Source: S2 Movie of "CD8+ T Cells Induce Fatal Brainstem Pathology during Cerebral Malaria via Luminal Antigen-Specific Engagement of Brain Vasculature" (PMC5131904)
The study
The authors infect mice with the malaria parasite Plasmodium berghei ANKA, a model of cerebral malaria, and use intravital two-photon microscopy and other methods to study how immune cells behave in and around brain blood vessels and what they contribute to the disease.

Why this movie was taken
It is part of the description of innate immune cells in the living brain. It shows one LysM-gfp/+ reporter mouse at day 6 after infection, the stage at which mice have neurological symptoms. Green: GFP in myelomonocytic cells (monocytes and neutrophils). Red: blood vessels, labelled with Evans blue dye injected into the blood. Imaging is through a thinned skull window (meninges and superficial neocortex), shown as a 3D reconstruction over time. After a title card there is a single panel, with a printed clock in min:sec reading 26:40 in the last frame; the frame interval is not stated. Scale bar 30 µm. White arrows are added by the authors; their caption says they concern a capillary and a post-capillary venule, without saying which is which.

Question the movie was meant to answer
Where are the myelomonocytic cells relative to the brain vessels, how do they behave, and what is the state of the vessels around them?

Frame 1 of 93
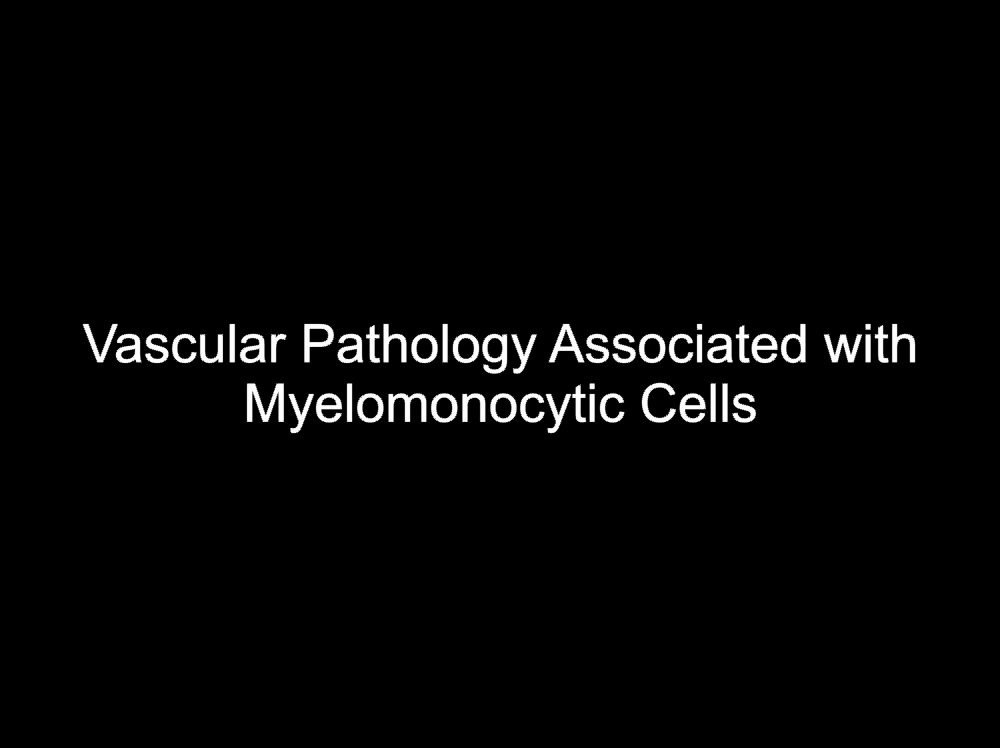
The system is the surface circulation of a living mouse brain, where meningeal and superficial cortical vessels feed capillaries that drain into post-capillary venules. Endothelial cells sealed by tight junctions, backed by pericytes and astrocyte endfeet, normally keep plasma proteins and most leukocytes out of the tissue. Evans blue binds largely to plasma albumin, so it outlines perfused lumens; dye outside a vessel would suggest a leaky barrier, and a lumen without dye could mean lost flow. LysM-driven GFP marks mainly neutrophils and monocytes, which in healthy brain mostly pass through in the blood, although some resident macrophages may also carry the reporter.

In other work on P. berghei ANKA infection, parasitised red cells and inflammatory cytokines activate the endothelium, which displays adhesion molecules such as ICAM-1 and VCAM-1 and holds leukocytes, especially in venules. The movie can test whether GFP-positive cells roll, arrest, crawl or leave the vessels at day 6, and whether nearby vessels are narrowed, blocked or leaking. Finding them together would not by itself show which causes which.

This frame is only a title card, announcing vascular pathology associated with these cells. It shows no cells or vessels, so the starting state of this animal's circulation cannot yet be judged.

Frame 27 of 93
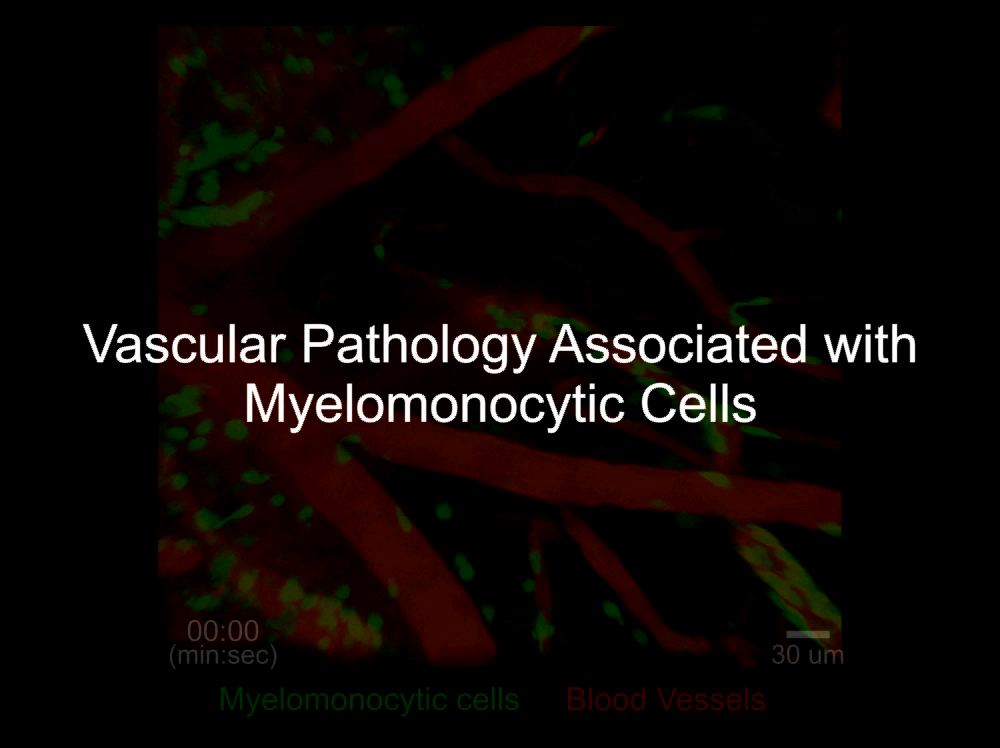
At the first time point (00:00), the brain circulation already holds many myelomonocytic cells, unevenly distributed among vessels. The widest vessels are evenly filled with Evans blue, so plasma reaches them, and only a few GFP-positive cells lie along their edges. By contrast, one smaller vessel, roughly 30 µm wide and probably a venule, is crowded with elongated cells, and another short stretch of vessel is similarly lined. This pattern would fit leukocytes arresting on activated venular endothelium, although a single time point cannot separate adherent cells from passing ones.

Other rounded GFP-positive cells sit beyond the dye-filled lumens, suggesting they have left the blood, unless they occupy poorly perfused capillaries or are resident macrophages. Near one dense cluster, Evans blue is patchy and poorly confined, possibly from plasma leakage or from vessels at another depth merged in the reconstruction. The title is still fading out, so overall dimness says nothing about perfusion.

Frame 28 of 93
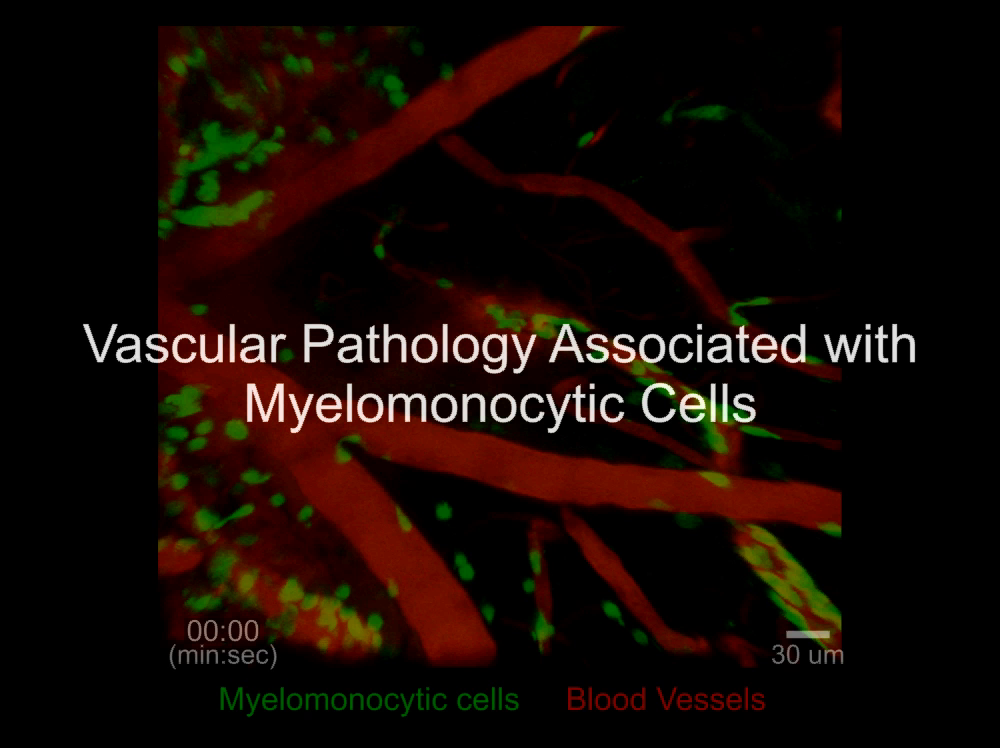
The circulation has not changed: the clock still reads 00:00 and every cell holds its place, so the brighter dye and GFP come from the title fading, not from new perfusion or recruitment.

The clearer view refines the starting state. In the cell-crowded vessel, probably a venule, Evans blue fills the gaps between elongated myelomonocytic cells, so plasma has reached its lumen despite the crowding; whether blood still flows there cannot be told from one time point. Narrower vessels, of capillary size, hold GFP-positive cells spaced along them with fainter, uneven dye, which could mean that single cells take up much of the lumen and hinder flow. A dim dye haze lies beside the cell-rich vessel in mid-field and among the scattered cells near the large vessel junction, while tissue between other vessels stays dark. That local contrast fits plasma leakage, but out-of-focus or overlapping vessels could also produce it.

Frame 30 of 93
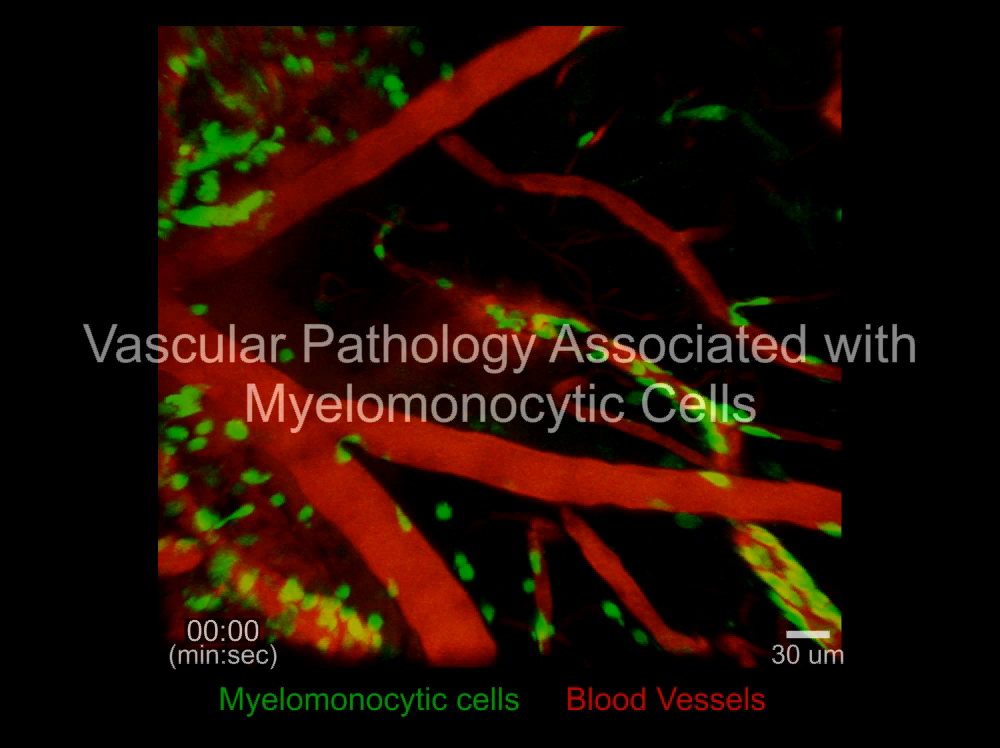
No time has passed for the tissue: the clock still reads 00:00 and the myelomonocytic cells keep their positions and shapes, so the stronger GFP and Evans blue again come from the title fading.

The clearer view suggests how the cells are arranged along one drainage path. In mid-field, a thin, curved capillary carrying single, spaced GFP-positive cells appears to lead into a wider vessel lined with many elongated ones, probably a post-capillary venule, with dye haze beside the start of the crowded stretch. Such a step up in cell number would fit the venular endothelium holding leukocytes by adhesion, while capillaries hold them singly, perhaps because the lumen is so narrow. The large vessels nearby remain evenly filled with only a few cells at their margins, including one at a branch point, so accumulation is selective rather than uniform. Whether these cells are arrested, and whether the haze is leakage, still needs later time points.

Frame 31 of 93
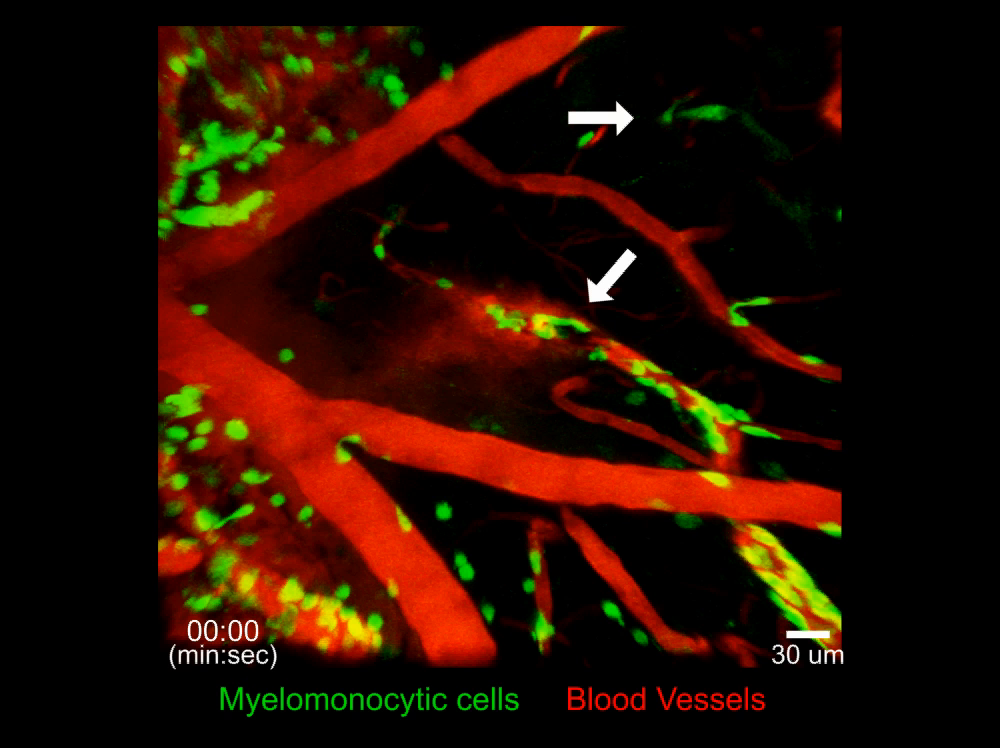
The tissue is still at 00:00 and no cell has moved, but with the title gone, two vessels the authors mark show different kinds of damage. The mid-field vessel, probably the post-capillary venule, seems to have lost its barrier where myelomonocytic cells cluster. There Evans blue has no sharp wall edge and spreads as a haze fading over several tens of micrometres, while the same vessel farther along, and the large vessels, keep crisp outlines. That strengthens the case for plasma albumin leaking through loosened endothelial junctions over blurred overlapping vessels. A dark patch beside an elongated cell in this stretch could also mean a locally obstructed lumen.

The other marked site, probably the capillary, holds elongated GFP-positive cells in a vessel-like line with almost no dye. This would fit cells plugging a capillary that plasma no longer fills, although greater depth or cells outside a vessel could look similar. Neither site yet shows whether the cells cause the damage or gather because of it.

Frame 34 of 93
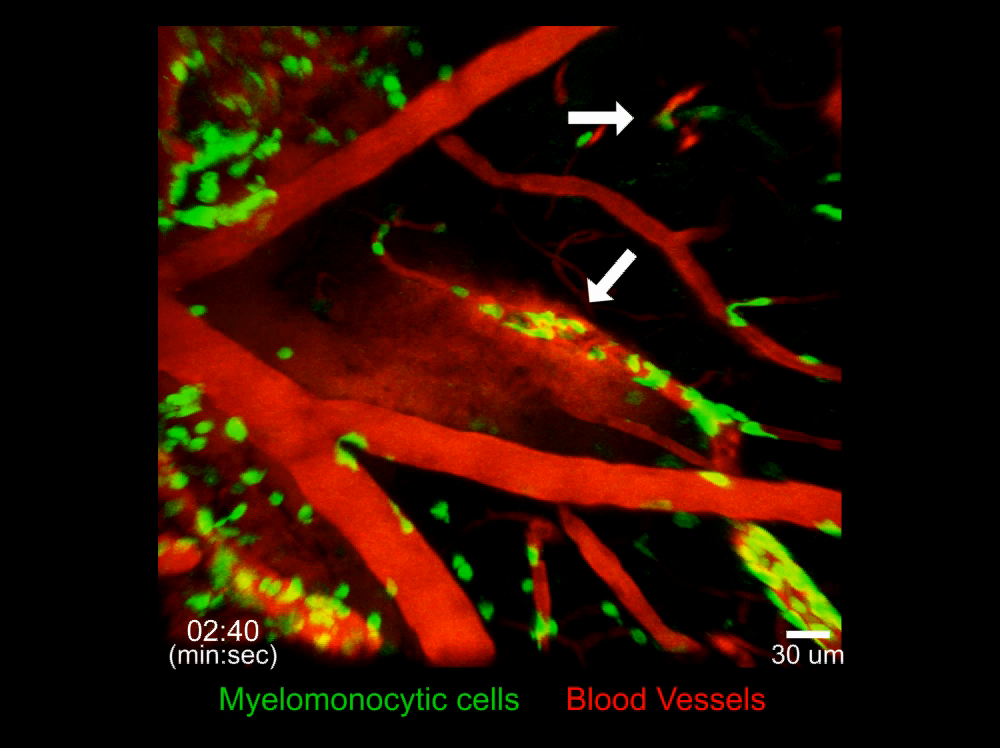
The marked post-capillary venule is probably leaking plasma into the surrounding brain. Within 01:20 the Evans blue haze between it and the neighbouring large vessel rises about 2.5-fold; by 02:40 it is more even and extends toward the hooked capillary. Large vessels do not brighten, and simple overlap of fixed vessels would not spread like this. At 01:20 the haze peaks about 45 µm from the venule rather than fading steadily away from it, so albumin may be carried by fluid along a surface or perivascular compartment, or come from a second source. Some fine vessels fade or appear, so a small depth shift may contribute.

Meanwhile the myelomonocytic cells at the leak change shape and pack into a tighter cluster, staying in that stretch rather than washing away, which fits adhesion with local crawling. The lead cell in the feeding capillary advances roughly 12 µm toward the venule, about 5 µm/min, far slower than free flow. Cells at the large branch point stay there, though one extends a process along the wall.

At the marked capillary, dye newly appears beside the GFP-positive cells, bright over about 350 µm² by 02:40, while a neighbouring fine capillary stays steady and the elongated cell dims. Plasma may be re-entering a partly blocked vessel or starting to leak.

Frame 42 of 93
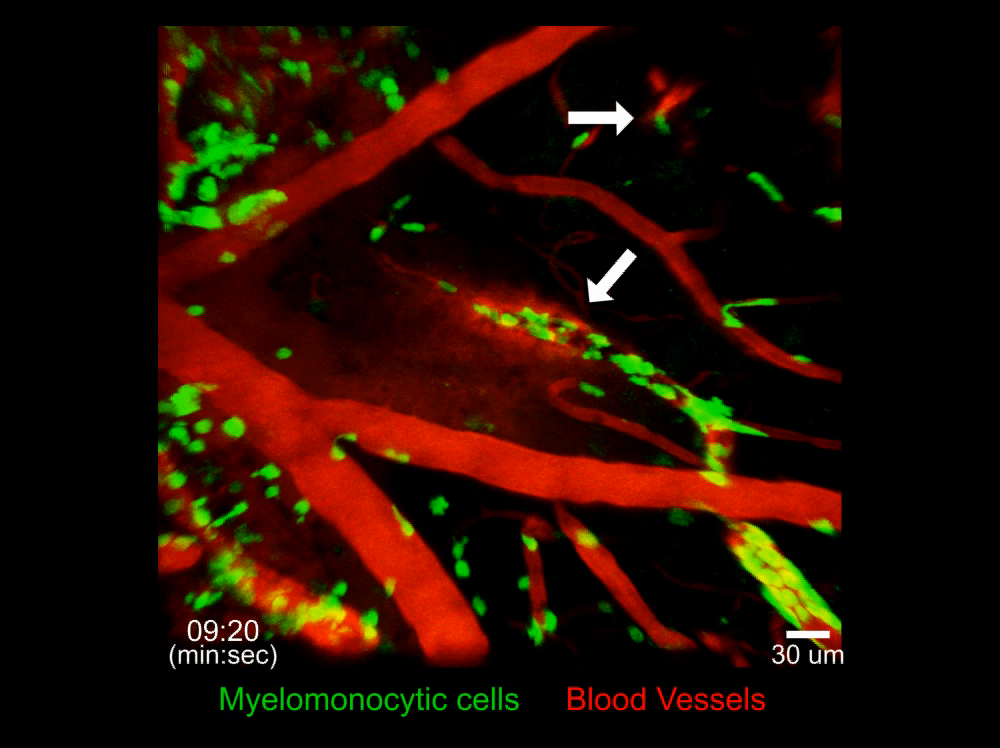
Myelomonocytic cells are creeping through the feeding capillary in both directions, which fits adhesive crawling or slow flow that stalls and reverses. A trailing cell leaves the capillary's bend and advances about 46 µm between 02:40 and 08:00, roughly 9 µm/min, while the lead cell reaches the venule's mouth by 05:20, then slips back about 10 µm by 08:00. At 09:20 only one cell remains between bend and venule, so one has probably left, but images 80 seconds apart cannot say which. Inside the venule the tight cluster loosens into a longer chain, and by 09:20 cells line the short outlet to the large vessel, which earlier held mainly dye. The accumulation is therefore a slow, shifting traffic jam rather than a fixed plug.

Evans blue around this venule stays brightest at its wall, while the wider haze holds until about 06:40, then falls by roughly 40% by 09:20. Leakage may have slowed while albumin disperses, though focus may contribute. At the marked capillary, dye flares to about 1,700 µm² by 05:20, then contracts to about a quarter of that. Nearby fine vessels show no matching jump, so a brief focal leak beside the cells is more likely than a depth shift. Large vessels keep crisp outlines.

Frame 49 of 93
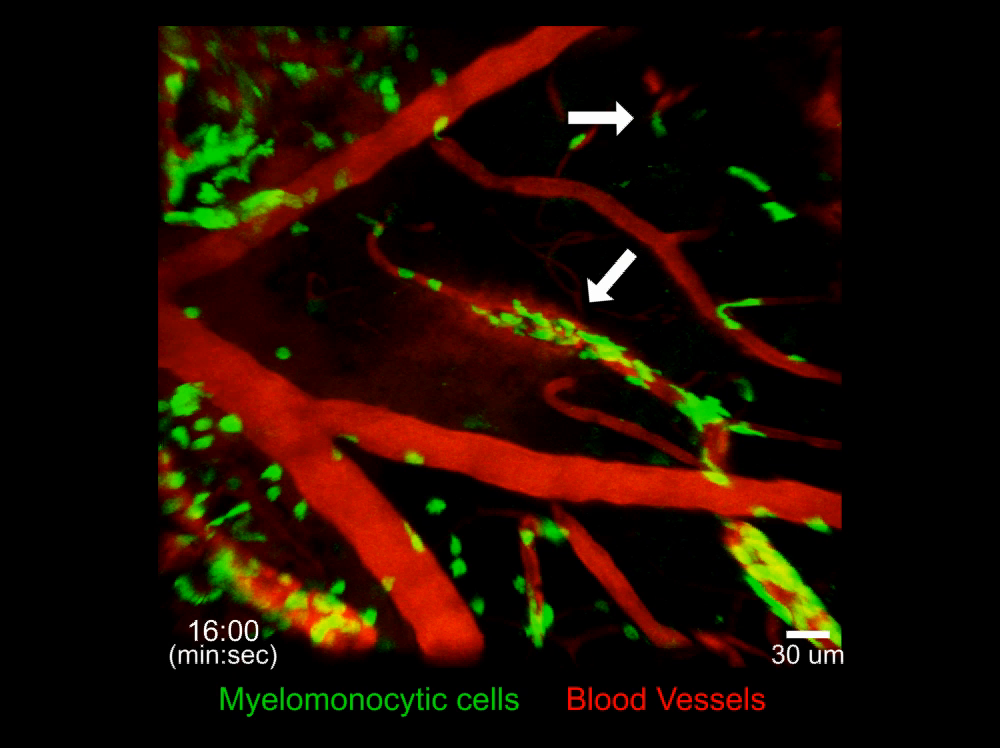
Myelomonocytic cells are slowly redistributing while plasma continues to reach the marked venule. In the feeding capillary, the cell nearest the venule moves back upstream, about 19 µm from 09:20 to 13:20 or 5 µm/min, until it meets another cell coming from the bend at 14:40; by 16:00 they have separated. In other work, patrolling monocytes crawl with or against the flow at about 12 µm/min in microvessels [PMC5742122], so this could be crawling, although reversing flow in a poorly drained capillary would look similar. Dye fills the capillary on both sides of the pair, so their meeting has not emptied it of plasma.

Cells stacked in the venule's outlet thin out, and by 16:00 dye fills most of it, making the earlier crowding there temporary. The cluster at the outlet bend persists, probably through adhesion. The densely packed large venule similarly shifts from tiled cells toward looser ones with plasma between them.

The wider haze keeps fading, reaching its lowest level around 13:20 and staying low at 16:00, and dye at the marked capillary also contracts. Both fit leaks that have slowed.

Beside a smaller vessel, one cell shifts from over the lumen to the gap beside it between 12:00 and 16:00. It may be exiting or crawling along the outer wall, since a 3D projection cannot separate these.

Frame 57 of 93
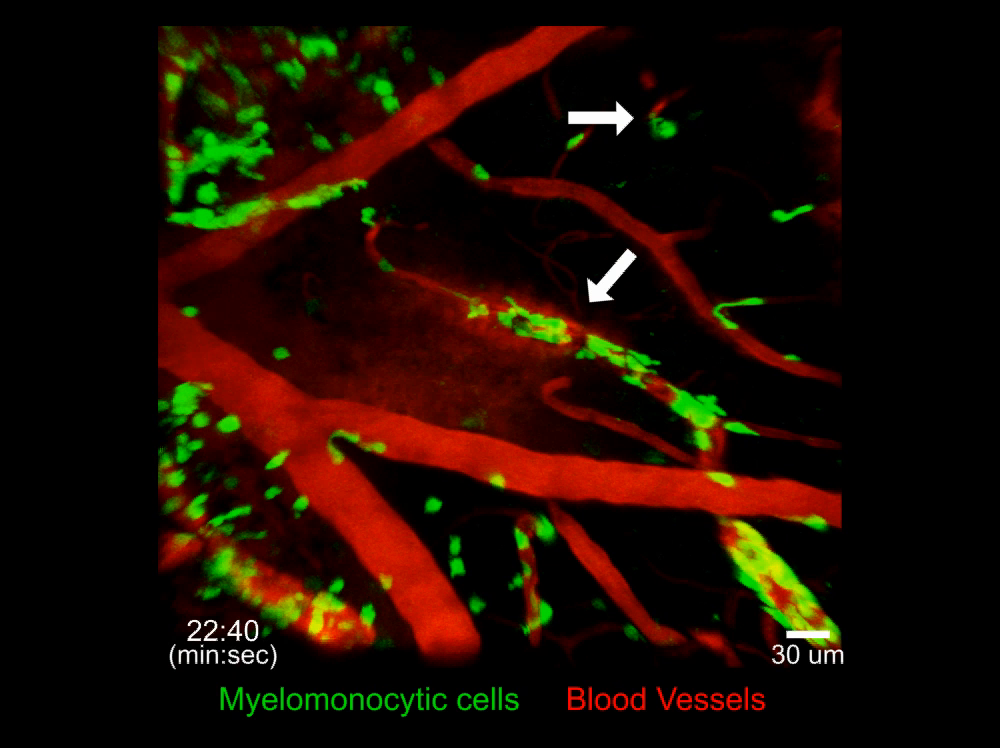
Myelomonocytic cells are intermittently blocking the feeding capillary while others crawl. Two cells bunch together by 18:40, leaving a dye-free stretch behind them. By 20:00 the front one has probably joined the venule, while the rear one stays and edges back upstream. The segment between it and the venule is dark until a thin dye thread returns by 22:40, so cell transit can interrupt plasma filling.

The haze beside the marked venule rises again at 17:20, about doubling toward the large vessel but changing little next to the cell cluster, and it stays raised to about 22:40. This could be a second pulse of leakage spreading through the same compartment or coming from another site; a small change of depth is also possible, although large vessels do not brighten.

One cell grips the mouth of a side branch until about 20:00, then enters it at roughly 13 µm/min, and another stretches around the large fork. Along the big vessel, a cell chain advances about 35 µm, fitting integrin-dependent crawling. A rounded cell crosses the undyed gap to the capillary's bend, probably through tissue, though an unperfused vessel is possible.

In the marked venule, the outlet refills with cells, then partly clears, and a dye gap divides the chain. At the marked capillary, an elongated cell creeps about 55 µm along a faint fine vessel and joins the GFP-positive cell already there.

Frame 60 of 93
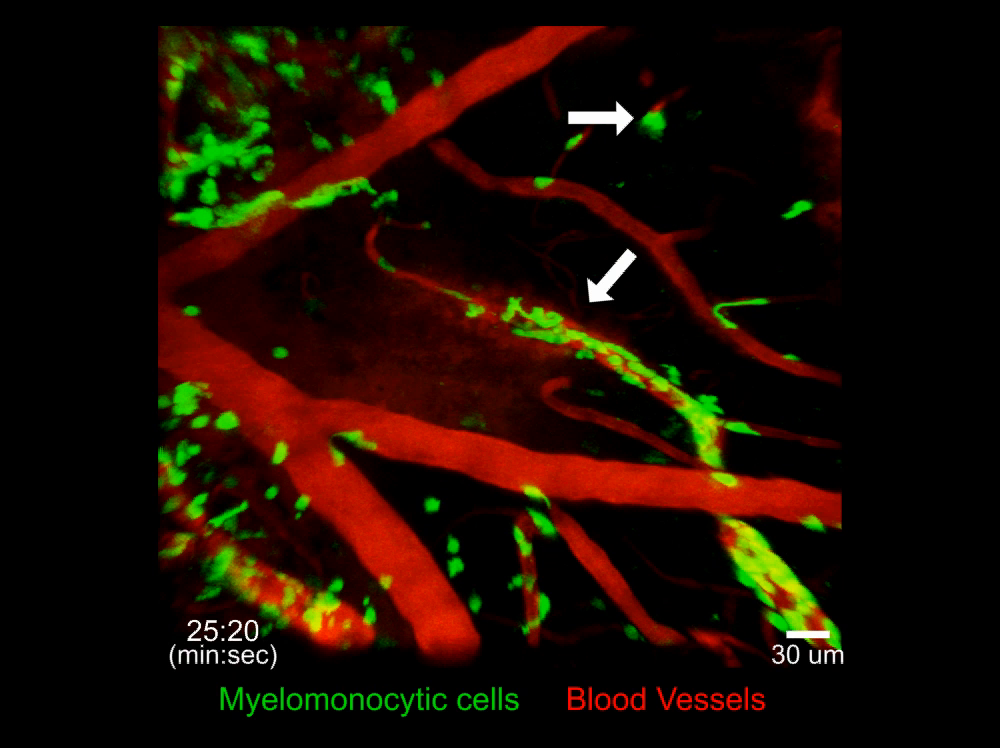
Myelomonocytic cells are repacking the marked venule while others crawl along walls of well-filled vessels. On the medium-sized vessel, one cell advances about 45 µm in 02:40, roughly 17 µm/min and faster in the first half; another moves about 25 µm along the large vessel. These are crawling speeds, far below blood flow, as expected of integrin-dependent patrol or search for an exit site.

In the marked venule, cells fill the outlet by 24:00, and the dye gap in the chain is bridged by 25:20, while the tiled upstream cluster opens into irregular, protrusive shapes. Plasma still shows between the cells, so crowding again shifts without sealing the lumen. Some cells project beyond the dyed lumen, possibly perivascular. The surrounding haze dims by about a quarter, so this repacking brings no visible surge of leakage.

The cell I saw reach the feeding capillary's bend now stretches away from it, favouring migration through tissue over capillary entry. Dye in that capillary is more continuous, suggesting its interruption was transient.

